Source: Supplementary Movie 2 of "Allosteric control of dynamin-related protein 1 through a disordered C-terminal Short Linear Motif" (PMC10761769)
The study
The authors work on Drp1, a GTPase that acts on mitochondrial and peroxisomal membranes. They alter the last six residues of the protein, a disordered stretch they call the CT-SLiM, and compare the variants with normal (WT) Drp1 in tests with purified protein, artificial membranes and cells.

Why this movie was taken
It is one of a set testing each variant on the same artificial membrane. There are no cells here. A lipid nanotube (PC, PE, cardiolipin and a little fluorescent RhPE) hangs freely between micropillars in a microfluidic chamber. Purified human Drp1 lacking its last four residues (ΔCT4) is added at 0.5 µM with 1 mM GTP. Only the RhPE membrane dye is seen, in grey on black; Drp1 itself is not labelled. Brightness per unit length reflects how much membrane is there, and so the tube radius. Single panel at left, fluorescence microscopy, background subtracted. The printed clock runs from 0.0 to 38.4 s, about 0.4 s per frame; whether 0.0 s is the moment of protein addition is not stated. Scale bar 3 µm.

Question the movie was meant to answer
What, if anything, happens to the nanotube after ΔCT4 Drp1 and GTP are added, where along it, and when?

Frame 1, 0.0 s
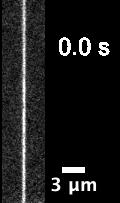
The system is a minimal stand-in for the neck of a dividing mitochondrion: a hollow lipid nanotube, held under tension between micropillars, that purified Drp1 can act on without adaptors, actin or ER. Cardiolipin, the anionic signature lipid of mitochondria, gives Drp1 a docking surface. In other work, Drp1 dimers and tetramers bind such membranes and polymerise into rings and helices around them; GTP-driven contacts between G domains of neighbouring turns, followed by hydrolysis, tighten the coat and squeeze the tube, sometimes to scission, while subunits also fall off and recycle. The experiment asks how much of this survives when the last four residues of the disordered tail are missing, and whether losing them weakens or releases the machine.

At this moment the tube is intact and unconstricted as far as RhPE can report. The dye forms one continuous, straight line across about 26 µm, with only fine, grain-like variation, so membrane is spread almost evenly and the radius is roughly uniform. No dim stretch marks a squeezed segment, and no bright swelling marks displaced lipid. Because ΔCT4 is unlabelled, it could already be bound or in small assemblies that have not yet deformed the membrane; the frame cannot tell.

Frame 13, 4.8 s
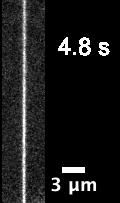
The nanotube keeps its shape through these 4.8 s: the RhPE line stays continuous and straight, and no stretch dims or swells by more than the grain that flickers from one moment to the next. ΔCT4 has therefore not yet squeezed any segment enough for the dye to report it, and the tube has not been cut.

This does not show that the protein is inactive. In other work on dynamin-family proteins, a lag commonly precedes constriction, while subunits bind, nucleate and grow into a coat long enough to bend the membrane against its own stiffness and tension. ΔCT4 could be in that silent phase, still arriving by diffusion, or bound too sparsely to deform the tube. Unlabelled protein and an uncertain addition time leave these possibilities open, so this interval serves mainly as a baseline: the tube is stable by itself, and a later local dimming that persists would stand out against it.

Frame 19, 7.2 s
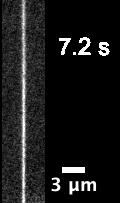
The nanotube still carries no constriction that RhPE can report: through 7.2 s the membrane stays continuous and straight, and the slightly fainter patches in its upper half shift from moment to moment instead of settling in one place. A coat that had begun to squeeze would be expected to hold its segment narrow, so a dim stretch should persist and probably deepen. These do not, and are better explained by noise or by the freely hanging tube wavering slightly.

The silent phase therefore extends by 2.4 s. If ΔCT4 is already on the cardiolipin-containing surface, its assemblies are probably still too short or too short-lived to overcome the membrane's bending stiffness and tension; GTP turnover may be dismantling small clusters as they form. Slow arrival of protein would look the same, so the delay alone cannot be assigned to the missing four residues.

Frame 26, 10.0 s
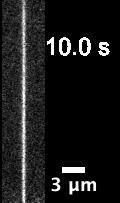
The nanotube still shows no response to ΔCT4 by 10.0 s: RhPE remains continuous along the whole visible length, and brief faint spots disappear again within a frame or two, so no segment has been held narrow and the tube has not been cut.

This extends the quiet period but limits only what the dye can resolve. A ring or a few helical turns of Drp1 would cover just tens of nanometres of tube, well below the optical blur, and even real squeezing there would remove too little RhPE signal to stand out from the noise. Short ΔCT4 collars could therefore be forming and falling apart unseen. What can be excluded is a persistent, strongly constricting coat spanning a substantial fraction of a micrometre or more. Whether ΔCT4 is nucleating slowly, still arriving or failing to assemble remains open.

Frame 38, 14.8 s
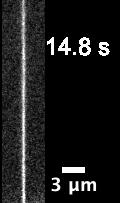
The nanotube remains uncut and shows no constriction that lasts between 10.0 and 14.8 s. At 14.8 s, RhPE is a little uneven in the upper third, with a small bright grain beside slightly fainter membrane. This could be lipid pushed aside by a newly forming ΔCT4 collar, but it is present in only this frame and is hardly larger than the earlier flicker, so I do not count it as an event.

If squeezing has begun there, the faint stretch should stay in place and deepen. A bright neighbour need not persist, because fluid lipid displaced from a narrowing segment can flow along the tube and spread out. For now, the tube's tension and bending stiffness are still holding its radius, and slow nucleation of ΔCT4 remains as plausible as late arrival.

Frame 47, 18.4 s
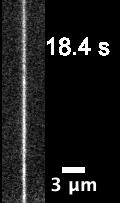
ΔCT4 may be starting to act at one place on the still uncut nanotube. From about 16 s, RhPE in a segment of roughly half a micrometre at the border of the upper and middle thirds averages about 20% below the membrane beside it, against about 10% in the first seconds. Single frames flicker nearly as much, so the weak spot emerges only when they are taken together, and I hold it as tentative. A short collar that narrows the tube slightly would look like this.

The bright grain of 14.8 s, in the upper third, stayed about 0.8 s and faded, so it was probably flicker or lipid passing along the tube. The upper third looks softer at 18.4 s, but its RhPE summed across the tube's width is unchanged. That is slight defocus of a hanging tube, with no membrane lost. The tube as a whole therefore keeps its radius against tension, and ΔCT4 has produced at most one shallow, local response.

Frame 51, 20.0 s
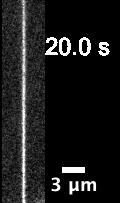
The nanotube remains uncut, and the same short segment at the border of the upper and middle thirds stays slightly thin in RhPE: over 18.8 to 20.0 s it averages roughly a quarter below its flanks. Its return to one place from frame to frame makes a small, stable cause more likely than flicker. A ΔCT4 collar of limited length, holding the membrane a little narrow without yet closing it, is a reasonable guess. A fixed local unevenness is harder to accept, because the spot was weaker in the first seconds.

The upper third as a whole is doing something different. It looks fainter and softer in some frames and sharper in others, while its total RhPE does not fall, as expected if the hanging tube moves slightly in and out of focus. Lipid is therefore not being squeezed out of that region. If a collar is present, tension and bending stiffness still limit how far it tightens.

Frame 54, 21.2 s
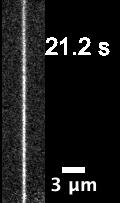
ΔCT4 has not cut the nanotube, and the weak spot at the border of the upper and middle thirds persists. RhPE dips most there at 20.8 s, and the apparent recovery 0.4 s later is incomplete: the segment stays about a fifth or more below its flanks, as in the preceding seconds. The strong single-frame dip is noise added to a shallow but lasting narrowing.

Persistence at one place is what a small bound assembly would give, whereas defocus would soften a much longer stretch. The upper third also changes in sharpness without losing total RhPE, so that broader fading is better read as the tube wavering. The segment neither lengthens nor deepens clearly, so a coat, if this is one, has probably stopped at a few turns or is adding and losing subunits at similar rates. The protein itself is unlabelled, so its presence there remains an inference.

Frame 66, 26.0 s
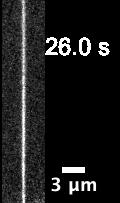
The nanotube stays uncut, and its one narrow segment neither recovers nor advances between 21.2 and 26.0 s. RhPE at the border of the upper and middle thirds averages about 24% below the adjoining membrane throughout, so the earlier weak spot was not passing flicker. If ΔCT4 is responsible, it holds a short stretch slightly narrow but cannot yet tighten it further, perhaps because too few turns have joined for GTP-driven contacts to overcome membrane tension.

The broader, edgeless fading of the upper third is a separate matter. It comes and goes as the tube's image softens and sharpens, while total RhPE across its width stays the same, which fits a hanging tube wavering in focus. The rest of the tube keeps its starting signal as well, which argues against ΔCT4 coating the whole length and thinning it evenly. The response so far is local and mild.

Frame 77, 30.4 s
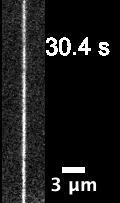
The nanotube narrows at two places at once, the first clear constriction. At 27.2 s, RhPE falls by about a quarter in a segment about 0.7 µm long in the upper third, where the membrane had kept its signal through 26.8 s. In the same frame the older weak spot at the border of the upper and middle thirds shifts about 0.4 µm toward the upper end and deepens by a similar amount. Both stay narrow through 30.4 s, about 3.5 µm apart, with membrane of nearly normal signal between them. Short ΔCT4 collars tightening by GTP turnover would give such sharp, fixed segments.

Their step within one frame suggests a shared trigger, perhaps a change in tension or a slip of membrane under the coats; that is a guess. From 28.8 to 30.0 s the tube also drifts out of focus and its image widens, but RhPE summed across the width stays low only in the two segments, so defocus does not explain them. The tube is uncut.

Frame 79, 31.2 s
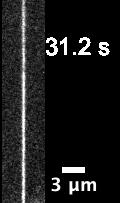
The two constrictions hold at 30.8 and 31.2 s: RhPE in each segment remains about a quarter to a third below its flanks, with the upper segment and the border segment in the places they took up at 27.2 s. The tube's image is sharp again after the earlier loss of focus, yet both segments stay thin, so they are properties of the membrane. The fairly abrupt step at the border is one edge of a narrow segment, beyond which the membrane is back at full signal.

Assembled ΔCT4 is the likely cause, because bare fluid membrane under tension should even out its radius within moments. Each collar must be stable enough to resist that, though one with rapidly exchanging subunits could look the same. Neither segment has lengthened or closed, so GTP-driven tightening is either balanced by membrane stiffness or has reached a partial stage. The tube remains uncut, and its slight sideways movement is ordinary wavering.

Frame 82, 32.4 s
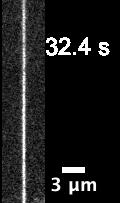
ΔCT4's two suspected collars keep the membrane narrow through 32.4 s, and the nanotube is uncut. Averaged over 31.6 to 32.4 s, RhPE is about a quarter below its flanks in both segments. The border segment looks softer in one frame and sharper in the next because of noise; its narrowing does not come and go. The membrane between and beyond the segments keeps its signal, so squeezing is confined to two short stretches and the upper third is not thinning as a whole.

In other work, Drp1 with GTP made tube fluorescence decline and recover repeatedly at discrete sites on wide tubes, read as constriction, relaxation and probable scaffold disassembly (PMC6286342). No such recovery is seen here since the segments formed. This suggests that, without its last four residues, the protein can still hold a constriction for at least 5 s. Lasting hold without further deepening also means tightening has paused.

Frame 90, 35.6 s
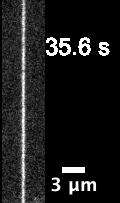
The two narrow segments persist to 35.6 s, in the upper third and at its lower border. RhPE stays about 28% below the flanks in each, averaged from 32.8 s onward. Apparent evening out at 34.0 s is flicker, since the frames around it carry the same dip. ΔCT4 probably holds both, because a patch of uneven illumination would not have appeared abruptly on membrane that had been even, nor at two places in the same frame.

The segments have now lasted more than 8 s without lengthening or deepening measurably. A coat adding many turns would spread along the tube, so each collar has probably stopped growing. A strip just below the border segment is brighter than it was before the constrictions formed. Part of that is the older weak spot having moved away, and part may be lipid pushed aside by the collar. The tube as a whole keeps its signal, so the remaining membrane has not been drained.

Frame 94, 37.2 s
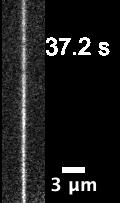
ΔCT4's two probable collars still hold at 37.2 s, with RhPE about a quarter below the flanks in each, and the nanotube is uncut. They have kept the membrane narrow for 10 s. From 36.4 to 37.2 s the tube's image also becomes softer and wider, most strongly in the upper third, as at 28.8 to 30.0 s. RhPE summed across the widened image does not fall, so this broad fading is the hanging tube moving out of focus, while the dips in the two segments remain real.

The softening blurs the edge of the border segment but does not erase it. ΔCT4 can therefore probably assemble and constrict without its last four residues. Each segment is only partly narrowed as far as the dye can resolve; a tighter neck shorter than the optical blur could be hidden inside or at the edge of one. Whether such a neck can be carried through to scission is not yet shown.

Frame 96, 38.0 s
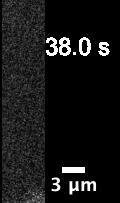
The nanotube has lost its mechanical continuity, most likely by scission. At 37.6 s its RhPE is down to about two thirds along the whole upper half, less so toward the lower end, where about 90% remains; by 38.0 s no tube remains in view. This loss is of total signal across the width, so defocus alone does not explain it, and bleaching would be slower. Either the whole tube thinned just before failing, or it let go during that exposure and withdrew toward its lower support, which cleared last. Recoil under tension fits both the speed and the direction.

ΔCT4 had held two segments narrow for about 10 s, and these still look thinner than their flanks at 37.6 s. A break at or beside a collar is therefore my preferred cause. In other work most Drp1 cuts fell at the edge of the scaffold (PMC6286342). The cut itself is not seen, could lie outside the view, and detachment from a pillar would look similar. A haze beside the lower end, present throughout, brightens by 38.0 s, perhaps from lipid delivered there.

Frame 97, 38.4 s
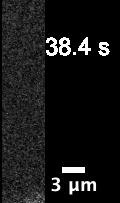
The nanotube does not return: at 38.4 s its former path still carries no RhPE above background, so the membrane is gone for the two final frames. Defocus had softened the tube twice without reducing its total signal and cannot account for this. A severed tube that has recoiled, its lipid drawn back toward the supports, fits best. The haze at the lower end stays brighter than before the loss, which is consistent with membrane having gathered there, though its source is out of view.

With ΔCT4 and GTP, then, the tube first carries one shallow weak spot, then two clear constrictions about 3.5 µm apart from 27.2 s, and is lost about 10 s later within two frames. Collar assembly, partial constriction and scission is my preferred reading. The order supports a link between constriction and break, but neither the cut site nor the protein is seen, so spontaneous rupture or detachment remains possible. The addition time is unstated, so the delay says nothing firm about the missing residues.

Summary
The system is a cardiolipin-containing nanotube under tension, a bare stand-in for a mitochondrial constriction neck. In other work, Drp1 with GTP constricts and severs such tubes without partners (PMC6286342). For about the first 16 s the tube kept its radius as far as RhPE can report. A short weak spot then became detectable at the border of the upper and middle thirds, about 20 to 25% below its flanks. At 27.2 s the tube narrowed clearly at two places in one frame: a new segment about 0.7 µm long in the upper third, and the older spot, which shifted about 0.4 µm and deepened. Both stayed about a quarter to a third below their flanks for 10 s, about 3.5 µm apart. At 37.6 s RhPE fell along the tube, least near its lower end. By 38.0 s the tube had gone from its whole 26 µm visible path, and it had not returned at 38.4 s. Constriction by short ΔCT4 collars, then scission and recoil, is my preferred reading. The protein and the cut were not seen.

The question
ΔCT4 with GTP is followed by local constriction and then loss of the tube. The constrictions lie in the upper third and at its lower border, and are clear from 27.2 s (27.2 to 37.2 s show them). The tube is lost between 37.6 and 38.0 s. The movie's published description calls this constriction and fission. Loss of four residues therefore does not abolish either, although this movie alone cannot exclude rupture or detachment. The cut site is not resolved. In the companion WT movie the tube carries many lasting constrictions but remains whole through 389.6 s, while the single ΔCT6 and CT+ tubes are lost at about 37 and 33 s on their own clocks. This suggests that WT constricts readily but cuts less readily on these membranes. Single tubes of unknown size and unstated addition times cannot establish it.

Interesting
First, two segments 3.5 µm apart narrowed within the same 0.4 s. A change in tension or a slip of membrane under the coats could trigger both; coincidence is possible. My confidence in a shared trigger is low to moderate. Labelled ΔCT4 imaged faster, with tube tension controlled, would test it.

Second, the segments held for 10 s without deepening measurably, and then the tube was lost within two frames. Partial constriction may persist until a rare final step cuts the neck, perhaps at a collar's edge, as most Drp1 cuts did in PMC6286342. My confidence is moderate for constriction leading to the break and low for its site. Millisecond imaging with no-GTP and no-protein controls would separate scission from rupture.

Third, the loss at 37.6 s was weakest near the lower end, and a haze beside that end, present throughout, brightened by 38.0 s. Recoil toward a support there would explain both. My confidence is moderate. A wider field, with RhPE measured before and after loss, would test this.

